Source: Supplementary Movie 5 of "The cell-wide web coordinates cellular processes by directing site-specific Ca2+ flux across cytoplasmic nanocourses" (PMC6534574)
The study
The authors isolate single smooth muscle cells (myocytes) from pulmonary arteries of adult male rats. They load the living cells with dyes and use confocal imaging to ask how calcium signals and organelles are arranged in the cytoplasm.

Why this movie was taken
It is part of the description of acutely isolated, differentiated cells; no drug or stimulus is mentioned for it. One cell is shown in a single panel. Green is Fluo-4, a cytoplasmic calcium indicator whose brightness can also depend on its local environment. The second colour, which appears magenta or whitish over green, should be LysoTracker Red, which labels endolysosomes (acidic organelles); the frames carry no colour key. Images are deconvolved confocal z sections. The paper gives a sampling rate of 0.25 Hz for this dual labelling (one image every 4 s); the file has 40 frames, but it is not stated that each is one sample. No clock or scale bar is visible.

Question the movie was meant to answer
Where do the LysoTracker-labelled organelles lie relative to the Fluo-4 pattern, and do their positions change over time or stay the same?

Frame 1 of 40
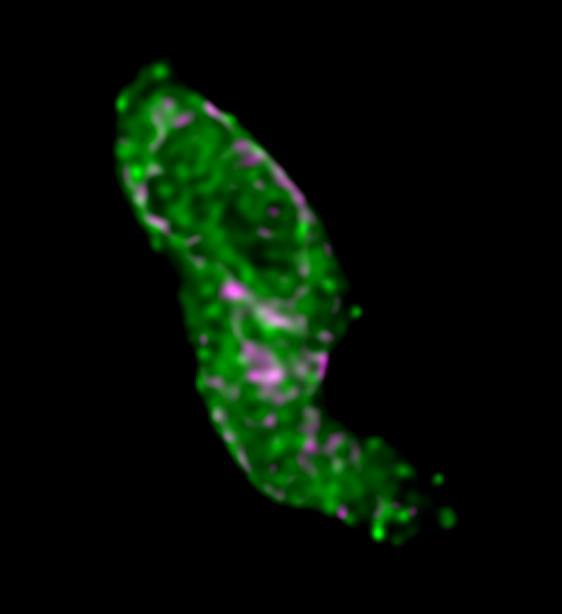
This is a single, freshly isolated pulmonary arterial myocyte, a contractile cell that narrows the vessel when cytoplasmic calcium activates its actomyosin. Such cells store calcium mainly in the sarcoplasmic reticulum. Endolysosomes hold a smaller acidic store; in other pulmonary arterial myocytes they gather near the nucleus and form junctions with the reticulum, where their calcium can trigger a larger release [PMC4126599]. Organelle position could therefore decide where a calcium signal arises and what it controls.

With no stimulus mentioned, the cell is probably at rest, although one frame cannot show whether calcium is steady. Its cytoplasm is not uniform, since Fluo-4 forms a mesh of brighter strands and spots around dim gaps, reflecting local calcium, dye environment or excluded volume. Endolysosomes marked by LysoTracker gather in large groups at mid-cell, beside a broad oval region at the wider end that may be the nucleus, although no nuclear marker confirms this. Arms of these groups curve around a small round space that is dim in both dyes. Others line the periphery as thin, elongated groups; beside the oval region the cytoplasm is a narrow rim, so those lie close to both its border and the plasma membrane. Few lie inside the oval. Some endolysosomes overlap strong Fluo-4 signal while others sit beside it; overlap within one section does not prove contact. The coming frames test whether these organelles stay anchored or travel.

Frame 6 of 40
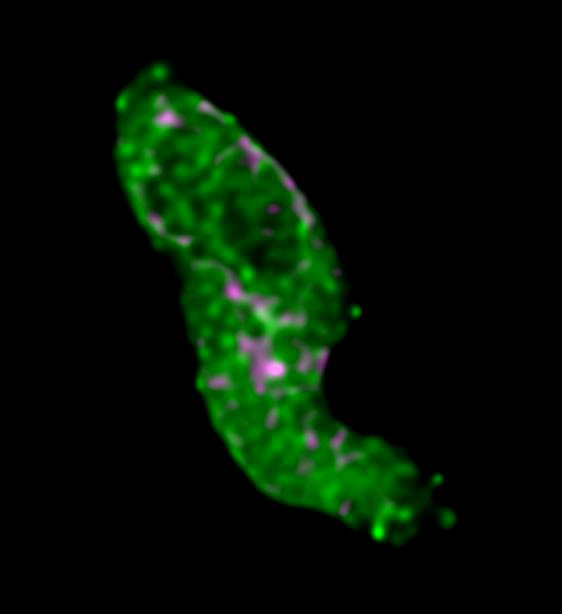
The endolysosomes are mobile, but their overall arrangement holds. Small ones in the narrower half change shape and brightness from frame to frame, too much to follow each one confidently, yet label keeps returning to the same main spot. A round body just beyond it in frame 5 is no longer distinct by frame 6, so it moved, dimmed or left the section. The mid-cell clusters keep their place while their outlines reshape. LysoTracker across the cell falls by over a quarter and thins along one flank of the narrower half, through bleaching, dye loss or organelles leaving the section. The cell outline and the brightest edge spots barely shift, so contraction or sideways drift is not carrying the organelles.

Probably motors move endolysosomes along microtubules, as in other cells [PMC9452499], while crowding or tethers retain others in the clusters; neither is labelled here. Few enter the oval region, and thin curved strands follow its border, which supports a nucleus-like barrier.

Fluo-4 in the narrower half rises by about a fifth in frame 6, while mid-cell and the oval region hardly change. The rise fills the gaps of the mesh more than it brightens the strands. It may be a regional calcium rise, although a slight tilt bringing more cytoplasm into the section would look similar. No cell-wide wave appears.

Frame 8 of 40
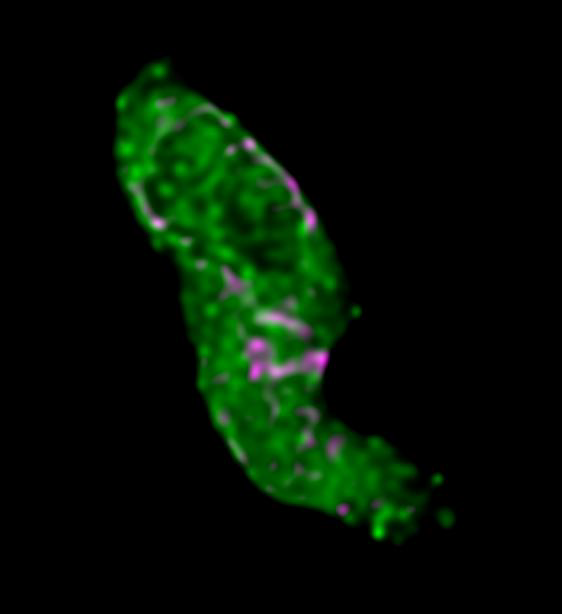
The mid-cell endolysosomes keep to the same territory but rearrange within it, so the cluster looks like a meeting place for mobile organelles rather than a fixed body. Its compact bright centre spreads out by frame 7. By frame 8 it has become two rounded bodies and a band reaching the concave edge, where the nearby LysoTracker patches have drawn together. The elongated group between this band and the oval region, present from the start, has come largely apart from the body at the oval's border. Sliding along cytoskeletal tracks, tubulation or fusion could each do this; the section cannot separate true joining from close packing.

Around the oval region, label extends along the border at the cell's wide end, while the strand nearest mid-cell breaks into spots. Two small spots inside shift, then are lost by frame 8; they may lie above or below a nucleus. Label also returns to the narrower half's flank, so the earlier thinning was transient.

Fluo-4 stays high in the narrower half in frame 7 and rises by up to a tenth elsewhere, then falls back across most of the cell by frame 8. If this was calcium, it was weak and brief, and the myocyte did not visibly shorten.

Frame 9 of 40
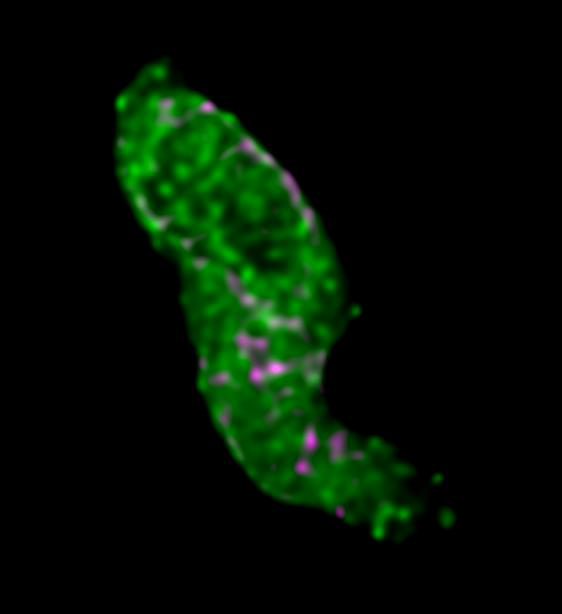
The endolysosomes' link to the concave edge was brief: the bright end of the band has faded to a weak patch, while two compact bodies now shine at its inner end. The organelles probably slid inward or left the section; a loss of acidity would also dim LysoTracker.

In the narrower half, the faint hook and nearby spots give way to two compact, bright endolysosomal bodies, through clustering, fusion or arrival from another depth. They stand at the same two places as a pair in frame 5, so these sites are reused. Endolysosomes still line the oval region's border, where beads brighten and fade and a short strand now points inward.

Fluo-4 in the narrower half drops to about a quarter below its frame 7 level, while the wide end brightens slightly. A slight tilt of the cell would produce just this see-saw, so the earlier rise is less secure as a calcium signal.

Most Fluo-4 strands and gaps in the oval region keep their places, steadier than the organelles. In other pulmonary arterial myocytes, similar strands within the nucleus are narrow tongues of cytoplasm in folds of the nuclear envelope, brighter than the nucleoplasm around them [PMC7587525]. Such folds would explain this lasting pattern better than brief calcium events.

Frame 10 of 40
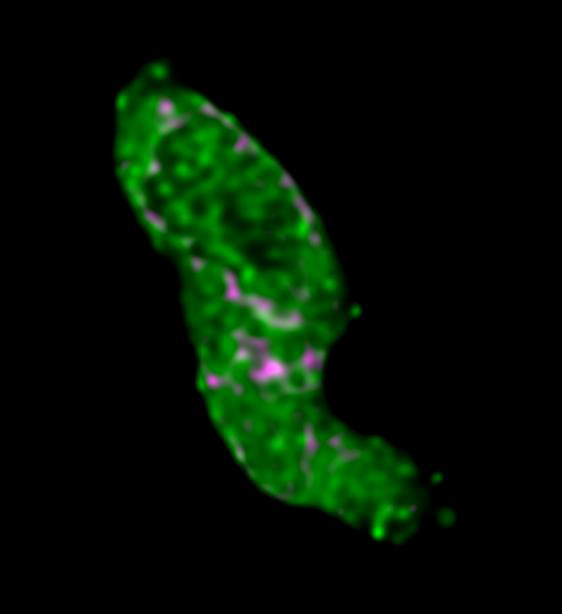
The endolysosomes regroup at mid-cell while the cluster keeps its territory. The two compact bodies are now one larger, bright, lobed mass, through close packing or fusion. LysoTracker is strong again in a compact body at the concave edge, so the loss there was only a lull; traffic in and out of the section explains that better than lasting loss of acidity. Between the mass and the edge, weak LysoTracker and Fluo-4 now outline a small dim-centred ring, perhaps tubules curving around something that excludes dye.

In the narrower half, the two compact bodies give way to a thin, faint strand, and their neighbour becomes smaller pieces. Stretching along a cytoskeletal track, tubulation or a change of depth could do this, so that grouping was short-lived. The body at the oval region's mid-cell border now joins the neighbouring group as one nearly continuous slanting curve, and the inward strand is gone.

Fluo-4 in the narrower half returns to its raised level within this one frame. So fast a recovery fits a brief calcium fluctuation or a small shift in depth, and in neither case does a cell-wide rise follow.

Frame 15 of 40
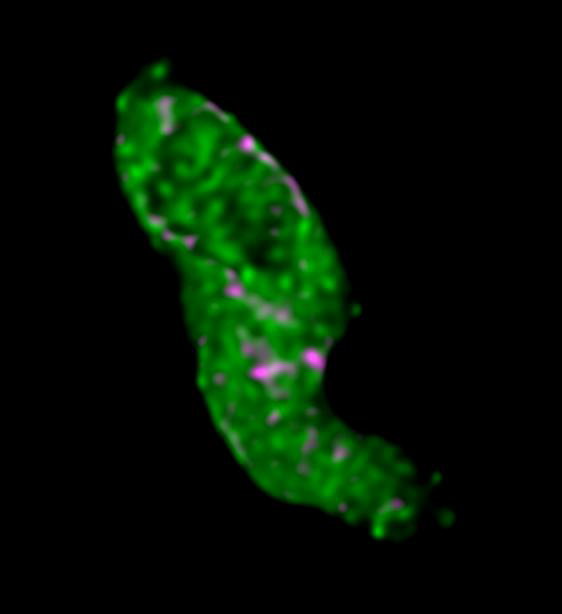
The endolysosomes keep exchanging links between fixed stations. The mid-cell mass condenses to a bright round body by frames 12 and 13, while a thin strand runs along the side of the small dim space, from the mass to the body at the oval region's border. An arc lay there in frame 1, so this route is reused. In frame 14 the mass spreads into a band meeting the body at the concave edge, and by frame 15 the two are separate again. Organelles or tubules probably reuse favoured routes, although a single section cannot prove transfer.

In the narrower half, two compact bodies return in frame 14 to the places they held in frames 5 and 9. One small endolysosome at that half's edge also keeps the same position it has had since frame 1, apart from lulls in frames 7 and 10, which suggests a tether or a repeatedly visited site. Only a few small spots appear over the oval region, consistent with organelles above or below a nucleus.

In frame 15, Fluo-4 rises by about a quarter in the cytoplasm beside the oval region's mid-cell end and convex flank, and less elsewhere. This may be a brief regional calcium rise; LysoTracker shows no matching flare. The bright Fluo-4 spot beside the border body persists and itself contains no LysoTracker.

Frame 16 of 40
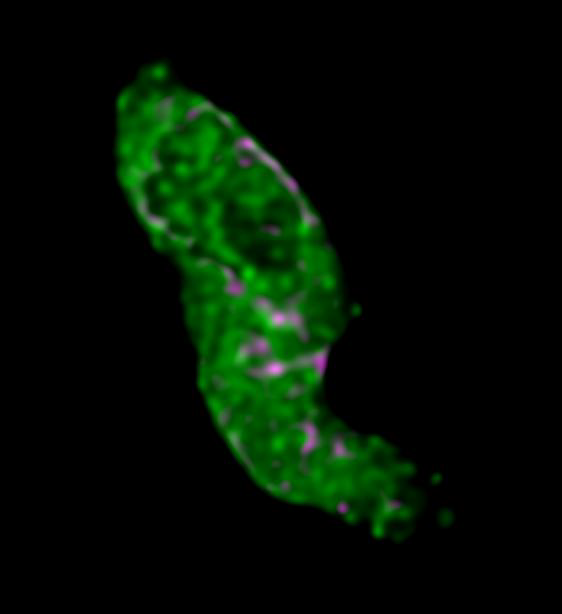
The endolysosomes remake their mid-cell link to the concave edge. The edge body, round and separate a frame ago, now lies flatter against the membrane and tapers into a thin strand reaching the bright central body. A tapered bridge is what a tubule pulled between two organelles would look like, though small organelles lined up along a track would blur into the same shape. Its return strengthens the case for a favoured route.

The neighbouring group, nearer the oval region, changes from a faint chain into a brighter body with several arms, probably as organelles or tubules spread along diverging cytoskeletal tracks. Around the oval region, separate beads give way to longer strands on both flanks, so endolysosomes redistribute along this border without filling the interior, where two small spots are replaced by one short streak.

The small endolysosome at the narrower half's edge brightens again in the same place. Fluo-4 beside the oval region falls back after its one-frame rise, so if that was calcium it was short and stayed regional; the bright spot beside the border body remains.

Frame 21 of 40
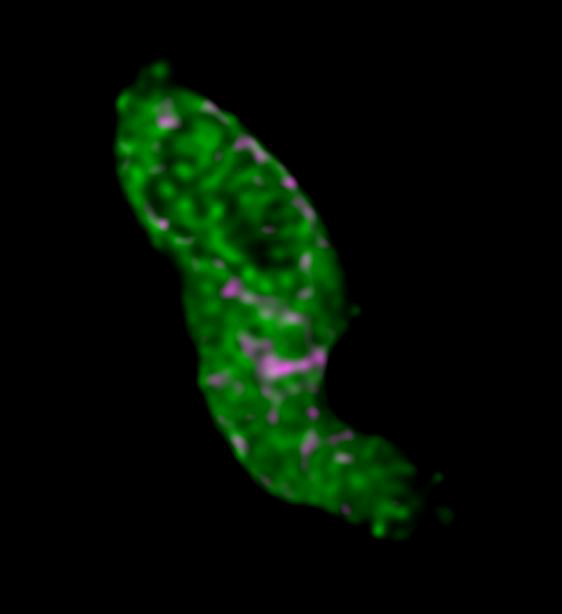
The mid-cell endolysosomes break and remake their link to the concave edge, again along the same short path. The tapered bridge gives way to separate bodies, one pausing just inside the edge in frame 18, then to a beaded chain. By frame 21 a thick band joins the centre to the edge. The beads favour several organelles queuing or tubules pinching and rejoining over one lasting tubule. A second favoured route runs between the body at the oval region's border and its neighbouring group, where a slanting strand appears, breaks up and returns.

Elsewhere, the long strand on the oval region's convex flank splits into patches, while a compact body returns near the wide end, where label also gathered early on. A small streak inside the oval keeps returning to nearly the same place, so it may sit in a nuclear fold or just above or below a nucleus. The narrower half loses most of its label in frame 20 and regains it in frame 21, except at its edge, where one endolysosome holds position but flickers, perhaps bobbing in depth. Fluo-4's spots and gaps mostly persist with no cell-wide rise, although the broad strand beside the slanting group has weakened relative to the cell. The organelles therefore rearrange within a steadier, but not fixed, cytoplasmic layout.

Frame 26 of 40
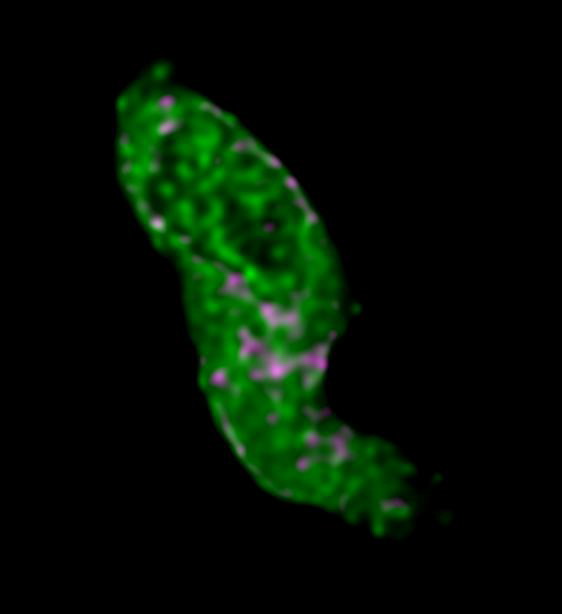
The mid-cell endolysosomes reopen a route between their stations: in frames 22 and 23 a strand runs from the group beside the oval region into the central mass, where similar links showed in frames 3 and 6. It breaks by frame 24, and a paler curved link follows. The path to the concave edge weakens, splits into bright separate bodies, and is bridged again by frame 26. Such repeated breaking and rejoining fits organelles shuttling along a shared cytoskeletal scaffold, though fusion and fission remain possible.

This link and the slanting route pass on either side of the small round space that both dyes leave dim. It has kept its place since frame 1, so endolysosomes may be routed around a lasting, unlabelled structure.

At the wide end, the compact body resolves into two, merges in frame 24 and separates again. In the narrower half, a branched strand breaks into spots that regroup, while LysoTracker becomes clear near the tip. The small endolysosome at that half's edge disappears and returns, so the site may be revisited rather than held by one organelle.

The oval interior stays sparsely occupied. Fluo-4's bright spot beside the border body persists, without a cell-wide calcium rise.

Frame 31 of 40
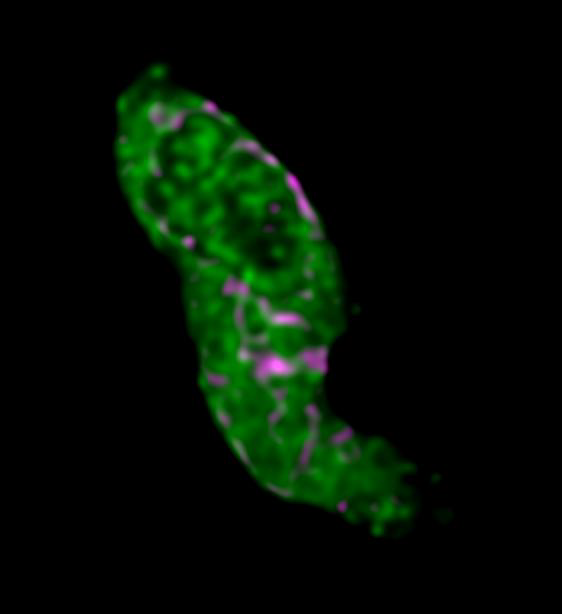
The endolysosomes spread from their mid-cell stations into a branching network. A side route returns: by frame 31 a thin strand runs down from the border body to a spot beside the central mass, along the line it took in frames 1 and 13. With the slanting group it curves around the small dim space, which LysoTracker outlines in frame 28, less completely in frame 29, and again in frames 30 and 31. Fluo-4 has been dim at this same spot from the start, whether or not endolysosomes surround it. An unlabelled organelle that excludes dye probably occupies it, with endolysosomes or their tubules bending around it.

The central mass breaks into separate bodies, then re-forms by frame 28, while the concave-edge body stays throughout. Toward the narrower half, a wavy tail extends from the mass and a lengthwise strand fragments and returns, consistent with reused cytoskeletal tracks. Beads on the oval region's convex flank lengthen into strands, yet only two small spots appear inside, at places marked several times before. Fluo-4's bright spot beside the border body outlasts this remodelling, again without a cell-wide calcium rise.

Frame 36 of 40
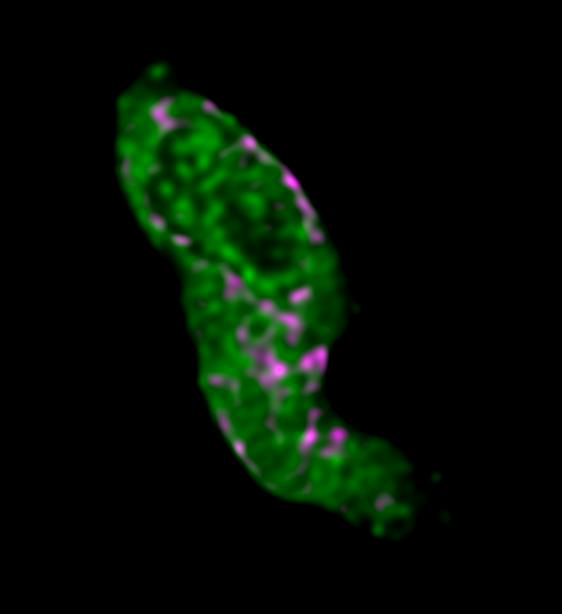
The endolysosomes drop the side route from the border body by frame 32 and return to the slanting one. Along it they form a chain, break up in frame 33, stretch into a nearly straight continuous strand by frame 35, then bead again. That reversal between strand and beads on one line fits a lasting track, with tubules extending and pinching or organelles queuing.

The small dim space beside this route stays in place while its LysoTracker border changes, and by frame 36 a ring encloses it again. This supports an unlabelled obstacle that endolysosomes bend around. The central mass breaks up in frame 33 and re-forms by frame 35, and a thick link to the concave edge forms briefly in frame 34; the edge body, steady before, splits and regroups too, so the stations outlast their contents.

Below the oval region's convex flank, a curved strand becomes branched, then a compact body appears nearby. A spot inside the oval strengthens in frame 33, peaks in frame 34 and fades by frame 35. It lies where spots have come and gone since frame 1, so organelles probably keep crossing the section at one place. Fluo-4's bright spot by the border body persists, with no cell-wide calcium rise.

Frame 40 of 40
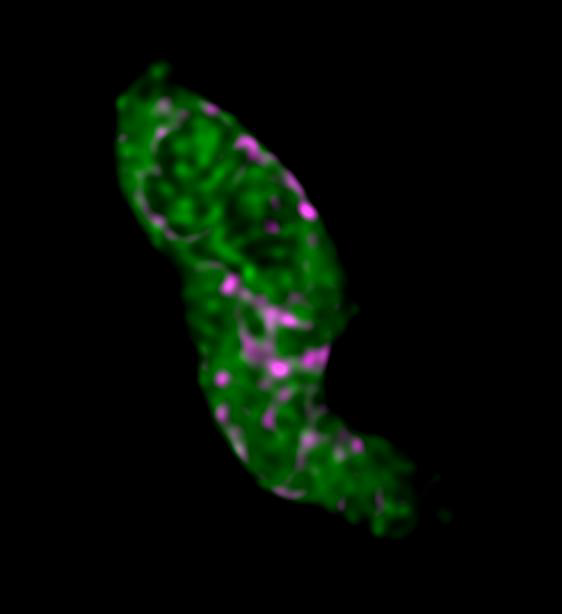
The endolysosomes end the movie as a linked mid-cell network that has rebuilt both its routes. The slanting route beads, breaks in frame 38, and re-forms as a strand in frame 39. The side route returns faintly in frame 38 and clearly in frame 40. The LysoTracker ring between them is round in frame 37, open in frame 38, and enclosed but elongated by frame 40, because the strands pass at different distances. The Fluo-4-dim space inside stays at the same spot throughout, so a lasting obstacle remains the best explanation.

On the oval region's flank opposite the convex one, beads give way by frame 40 to thin curved strands following the border, while only two spots lie inside, at the sites used before.

Across the movie, then, the stations persist while individual endolysosomes rearrange, probably along shared cytoskeletal tracks. LysoTracker across the cell, which fell early, is back near its starting level, so bleaching alone does not explain the early loss. Fluo-4 is about a fifth dimmer than at the start and the broad strand beside the slanting route has weakened, but the bright spot beside the border body remains. No cell-wide calcium wave appears; brief regional Fluo-4 rises came early, and shorter local releases could be missed.

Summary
Endolysosomes in this arterial myocyte are acidic organelles that, in other pulmonary arterial myocytes, form junctions with the sarcoplasmic reticulum and can trigger its calcium release [PMC4126599], so their positions could shape local signals. Here they kept a stable territory while rearranging within it. From frame 1 they gathered at mid-cell beside a probable nucleus, bordered it and lined parts of the periphery. About a third of the strongly labelled area was new in each frame, against about 5% for mitochondria in another cell of this study, yet the overall pattern resembled itself almost as well 38 frames apart as two frames apart. Mid-cell links broke and re-formed on the same lines: to the concave edge in about half the frames (strongest in 8, 21 and 34), along the slanting route in about half, from the group to the mass in frames 3, 22–23 and 40, and along the side route in frames 1, 13, 31 and 40. Alternating beads and strands probably reflect motor transport along shared tracks, with tubulation or fusion possible.

Fluo-4 showed no cell-wide wave. It rose briefly in the narrower half (frames 6–7, about a fifth) and beside the oval region (frame 15, about a quarter). These may be regional calcium rises, but an opposite change at the two ends in frame 9 suggests that small tilts contribute. Fluo-4 was about a fifth dimmer by frame 40, possibly from bleaching; LysoTracker fell about 40% by frame 16, then largely recovered. If each frame is one 4 s sample, the movie lasts about 156 s; that spacing is unconfirmed.

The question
Largely, yes. Endolysosomes lie in the cytoplasm around the oval region, at mid-cell and beneath the membrane, and were about six times sparser inside the oval. They tend to lie in cytoplasm with moderately bright Fluo-4 (on average the 67th percentile of the cell), but not at its peaks: the bright spot beside the border body never contained LysoTracker. Their positions both persist and change. The border, central and concave-edge stations were labelled in all 40 frames, and about half of all LysoTracker signal fell at sites occupied more than half the time, whereas individual bodies and links changed between neighbouring frames. This agrees with other work describing a static perinuclear cluster plus a subpopulation that migrates through the cytoplasmic network [PMC7587525]. Fluo-4 was steadier from frame to frame and did not simply follow the organelles. One section cannot prove contact or track every organelle through depth, and Fluo-4 brightness cannot separate calcium from dye environment.

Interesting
First, mid-cell links re-form along the same lines, around a small round space that Fluo-4 leaves dim at one place in every frame. This suggests lasting cytoskeletal tracks bending around an unlabelled organelle. I am confident of the recurrence and the fixed space, less sure of the causes. Labelling microtubules, mitochondria and reticulum, and depolymerising microtubules with nocodazole during faster volumetric imaging, would test this and separate tubules from queued organelles.

Second, LysoTracker repeatedly appears at two places inside the otherwise sparse oval region, clearly in about a third of frames at each. Endolysosomes may enter a nuclear fold or pass above or below a nucleus. In similar cells, narrow cytoplasmic invaginations do cross the nucleus and hold brighter Fluo-4 [PMC7587525], which would also explain the steady strands there. Confidence in the recurrence is good, and in a fold low. Nuclear and nuclear-envelope labels in three dimensions would decide.

Third, the bright Fluo-4 spot beside the border body outlasts both LysoTracker remodelling and the general dimming, while a broad strand nearby weakens. It could be a sustained calcium microdomain or a dye-retaining compartment. I am confident it persists, but not what it is, and the brief regional rises are equally unresolved. A ratiometric indicator or calcium-insensitive dye, with calcium chelation and ryanodine receptor block, would separate calcium from dye and depth effects.

